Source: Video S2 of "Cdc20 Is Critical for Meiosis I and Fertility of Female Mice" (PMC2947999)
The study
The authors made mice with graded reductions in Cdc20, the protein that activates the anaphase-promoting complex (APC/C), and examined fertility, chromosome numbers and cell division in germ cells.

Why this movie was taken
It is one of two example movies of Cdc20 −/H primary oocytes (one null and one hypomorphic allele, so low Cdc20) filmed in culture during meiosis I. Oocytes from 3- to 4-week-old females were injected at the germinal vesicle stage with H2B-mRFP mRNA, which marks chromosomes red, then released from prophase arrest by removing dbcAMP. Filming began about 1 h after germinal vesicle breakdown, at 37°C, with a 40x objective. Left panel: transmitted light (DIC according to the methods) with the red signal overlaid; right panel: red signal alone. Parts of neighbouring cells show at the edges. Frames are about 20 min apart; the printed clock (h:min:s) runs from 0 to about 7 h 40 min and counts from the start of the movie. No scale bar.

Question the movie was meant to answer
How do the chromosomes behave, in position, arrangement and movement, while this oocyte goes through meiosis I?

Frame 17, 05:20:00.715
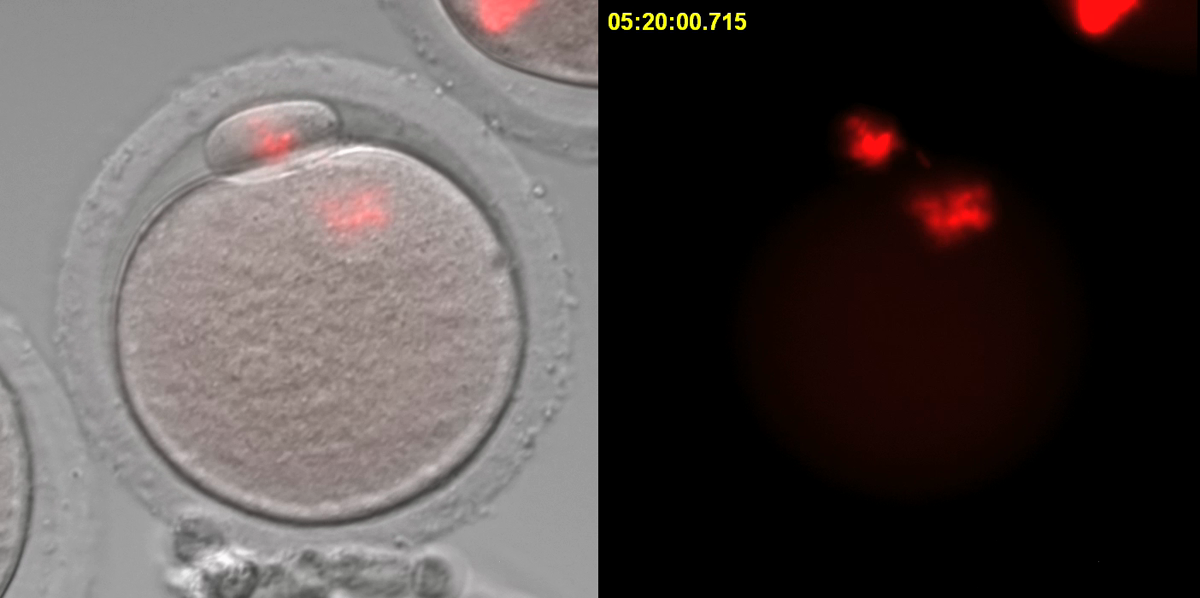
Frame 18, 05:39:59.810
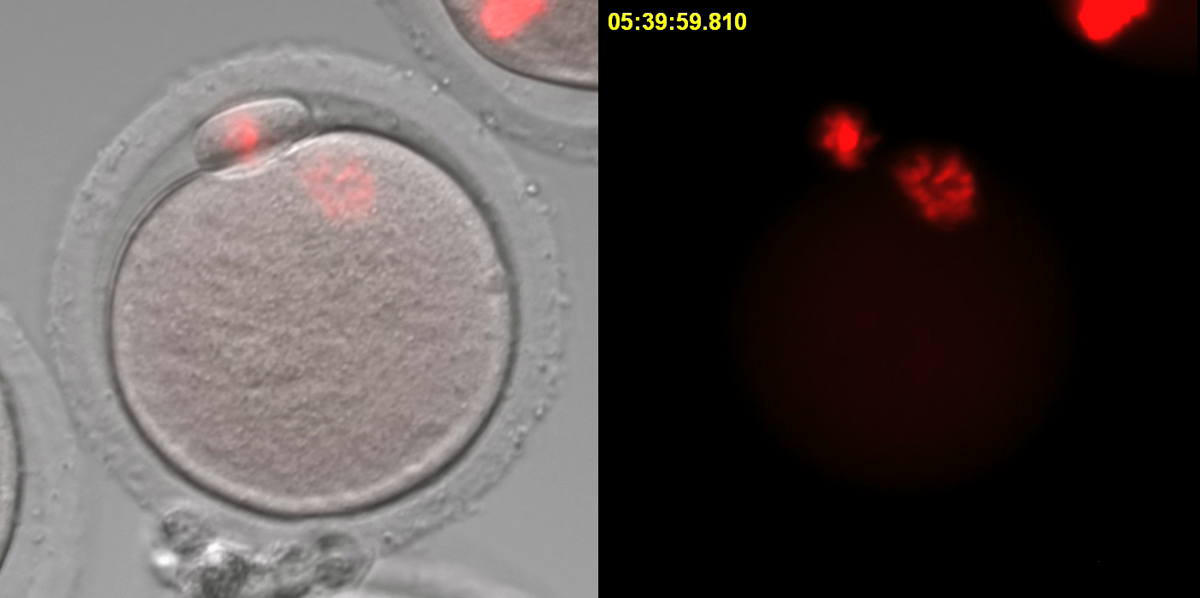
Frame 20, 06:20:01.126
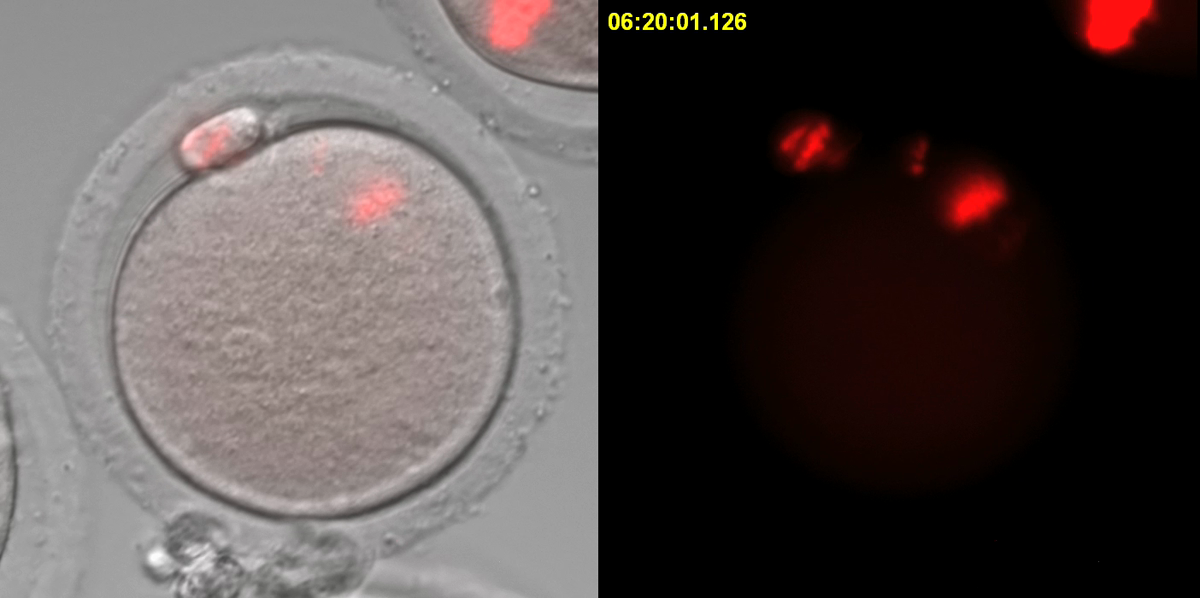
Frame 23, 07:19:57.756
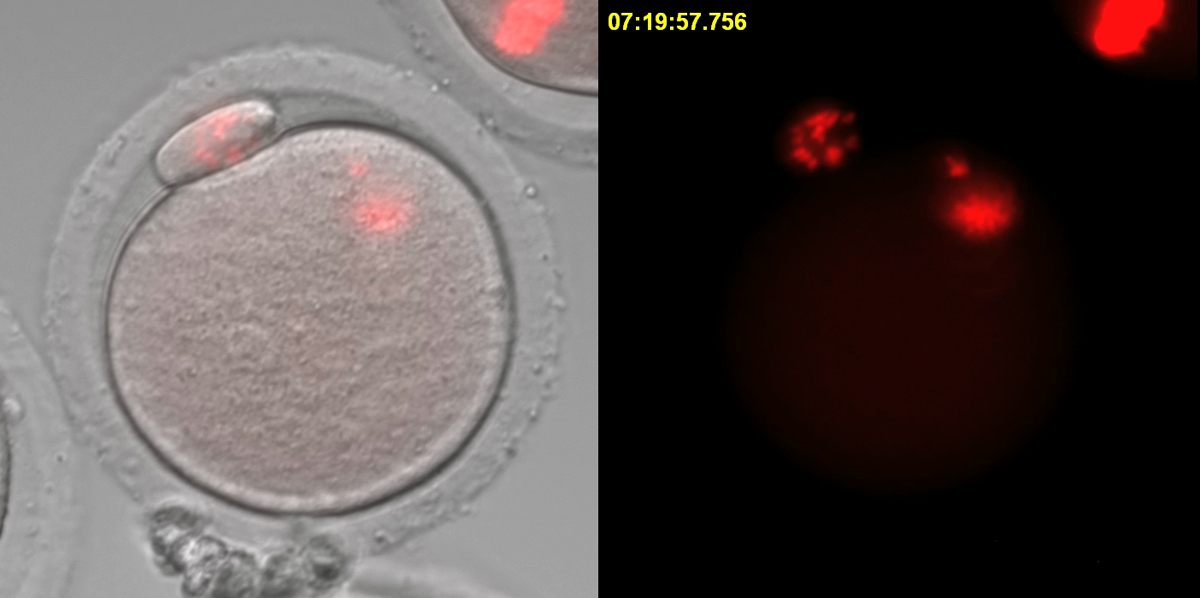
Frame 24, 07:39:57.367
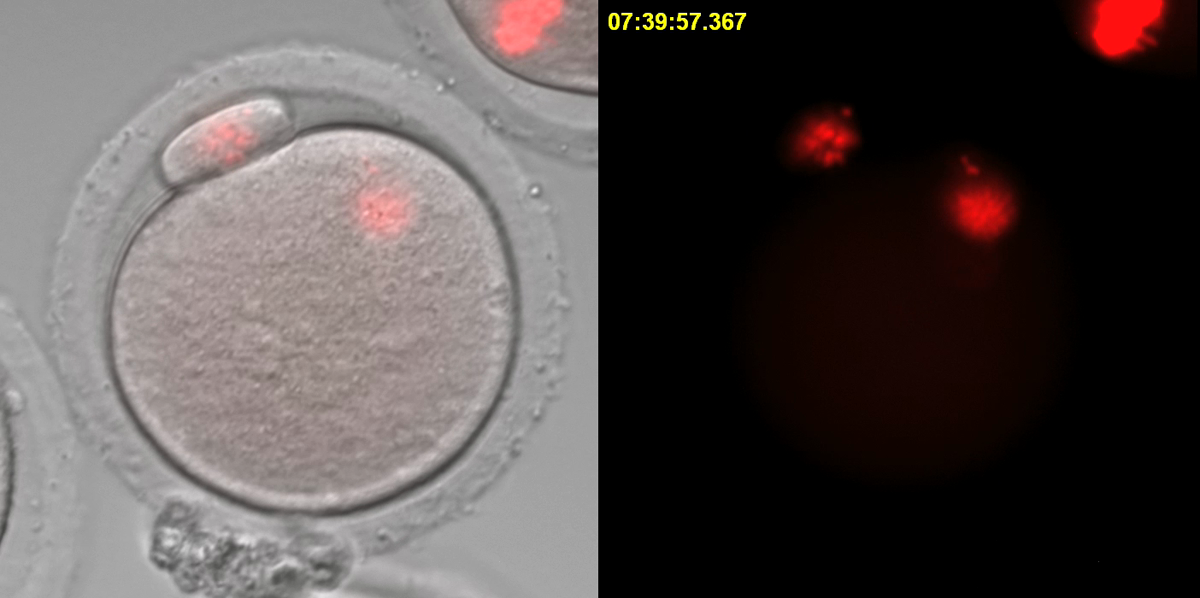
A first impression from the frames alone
A two-part chromatin clump stays unaligned for about 100 min. Frames: the clump stays separate in six consecutive frames, mostly with two joined parts, while the other chromosomes form a dense group. Established: most chromosomes congress in normal meiosis II, and a dyad consists of two joined sister chromatids. Inference: it may be one dyad without bi-oriented attachment, two single chromatids from premature sister separation, or an unseparated bivalent kept by the oocyte. These have different consequences: the last would be meiosis I nondisjunction and the second early loss of centromeric cohesion.

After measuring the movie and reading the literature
A straggling chromosome clump after the first division
In one mouse egg cell with little Cdc20, a small clump of chromatin stayed apart from the main chromosome group for at least 100 minutes after a first division with lagging chromosomes, drifting slowly toward it, and the film ends before showing whether it was stuck or merely late.

What cannot be settled comes first. There is no kinetochore or spindle label, no wild-type movie and no frame after 7:40, so what the clump is, why it lags and whether it ever aligns are untested.

What is seen, in one oocyte, is a small piece of chromatin apart from the main group in 6 of 6 final frames, about 100 min. It projects inside the egg and outside the polar body and is in focus. The first reader's core observation holds. The two-part description does not hold throughout: measured maxima are two in 4 of 6 frames, and by eye there are three or four lobes early. Nor does it stay still: it drifts from 68 to 45 pixels from the group's centre, roughly 13 to 9 µm on an assumed cell size, with two steps backward.

Normal mouse oocytes take about 150 min from anaphase I onset to finish congression in meiosis II, and a few chromosomes travel 15 µm out on the way. Here that predicts 6:10 to 6:30. Frames 19-20 are ordinary; the last four look late, by about an hour. The net approach, 0.05 µm/min falling to 0.02, is slower than published speeds, which speaks against simple lateness, though the two measures are not alike.

My reading is one or a few chromosomes late or unaligned in meiosis II. Signal of 5-6.5% of the rest in five frames suits one dyad, but frame 24 gives 3.3% and the main group is saturated. A link to the laggards of frames 13-17 is about even: position suggests it, but frame 18 shows no separate egg-side piece and the frame 17 rod may have entered the polar body. Retained bivalents are disfavoured by Figure S1; chromatids remain possible.

The other movie does not repeat the persistence (0 of 1). It shows only transient off-plate pieces, in frames 17-19 and 22. Low Cdc20 cannot be blamed: this oocyte reached anaphase about 5 h after GVBD, earlier than either genotype's average in Figure 6B, and juvenile oocytes lag by themselves.

The paper reports this oocyte's anaphase lagging. Figures 5-9 cover meiosis I and none shows a meiosis II straggler. The nearest opened work, PMC6680117, already describes distant chromosomes in normal prometaphase II. What is left is one longer-lasting example: a modest case of a known kind. Longer filming with labelled kinetochores beside wild-type littermates would decide it.

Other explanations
Identity and cause are separate questions; figures are rough inference.
Cause. Downstream of anaphase I lagging: 50%. Slow or failed congression unrelated to lagging: 35%, for: drift, normal 15 µm excursions, unfinished film; against: cleft-side position and late persistence. Neither, or unknown: 15%.
Identity. One dyad: about 55%, for: 5.3-6.5% of signal in 5 of 6 frames; against: three to four lobes early and 3.3% in frame 24. Two or more single chromatids from premature separation: about 20%, for: several changing lobes, and the supplementary video legends say sister chromatids part; against: lobes stay together in 6 of 6 frames, and predivision is mainly an old-age error. More than one dyad, or an unseparated bivalent: about 15%, for: four lobes in frame 19 and nondisjunction in juvenile oocytes; against: signal, and no bivalents or arm Rec8 in metaphase II, although that was other oocytes. Fragment: about 7%, no direct evidence.
Artefact, debris or chromatin outside the egg: under 3%; against: 6 of 6 frames, inside the outline, in focus.

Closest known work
Nearest opened: PMC6680117 (passages): normal mouse prometaphase II in 6 oocytes, stage times, a few chromosomes up to 15 µm out, syntelic ones near the poles. Same kind of position; there the chromosomes then align. Left as new: only one persistent example, about 60 min beyond the mean schedule, in a low-Cdc20 juvenile oocyte.
PMC13192740 (opened, preprint, passages): 3-week-old oocytes lag in 92.2% against 15.1% in young adults, with nondisjunction. Same age and lagging; normal Cdc20, no meiosis II straggler in what I read.
PMC4507009 (opened, passages): tracks meiosis I predivision and nondisjunction in aged oocytes; mentions selecting human metaphase plates with or without misaligned chromosomes.
PMC2947999 (source, passages): same movie, lagging reported, straggler not.
PMC11442388 (abstract in a check only, not opened): Aurora B/C maintain alignment in meiosis II.

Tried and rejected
Joining the clump to the frame 17 rod: unproven, no separate egg-side piece in frame 18. Signal ratio as an identity test: weak, because of saturation and a fall to 3.3% in frame 24. Lobe count: 1-3 maxima, and fewer than the eye sees. Plate angle: frame 19 contradicts it and the main group is nearly round in frame 24. Extrapolating the approach to normal plate width gave 246 min (centre) and 159 min (gap) after frame 19, too loose to predict alignment. Circle fits to red cytoplasm underestimate the cell edge; DIC used instead. Positive control: the detector finds the separate pieces in Video S1; negative: none beside the compact metaphase I group in frames 10-12, though it finds small ones in frames 7-9. Faint arcs below the main group in frames 20-24 remain unexplained.

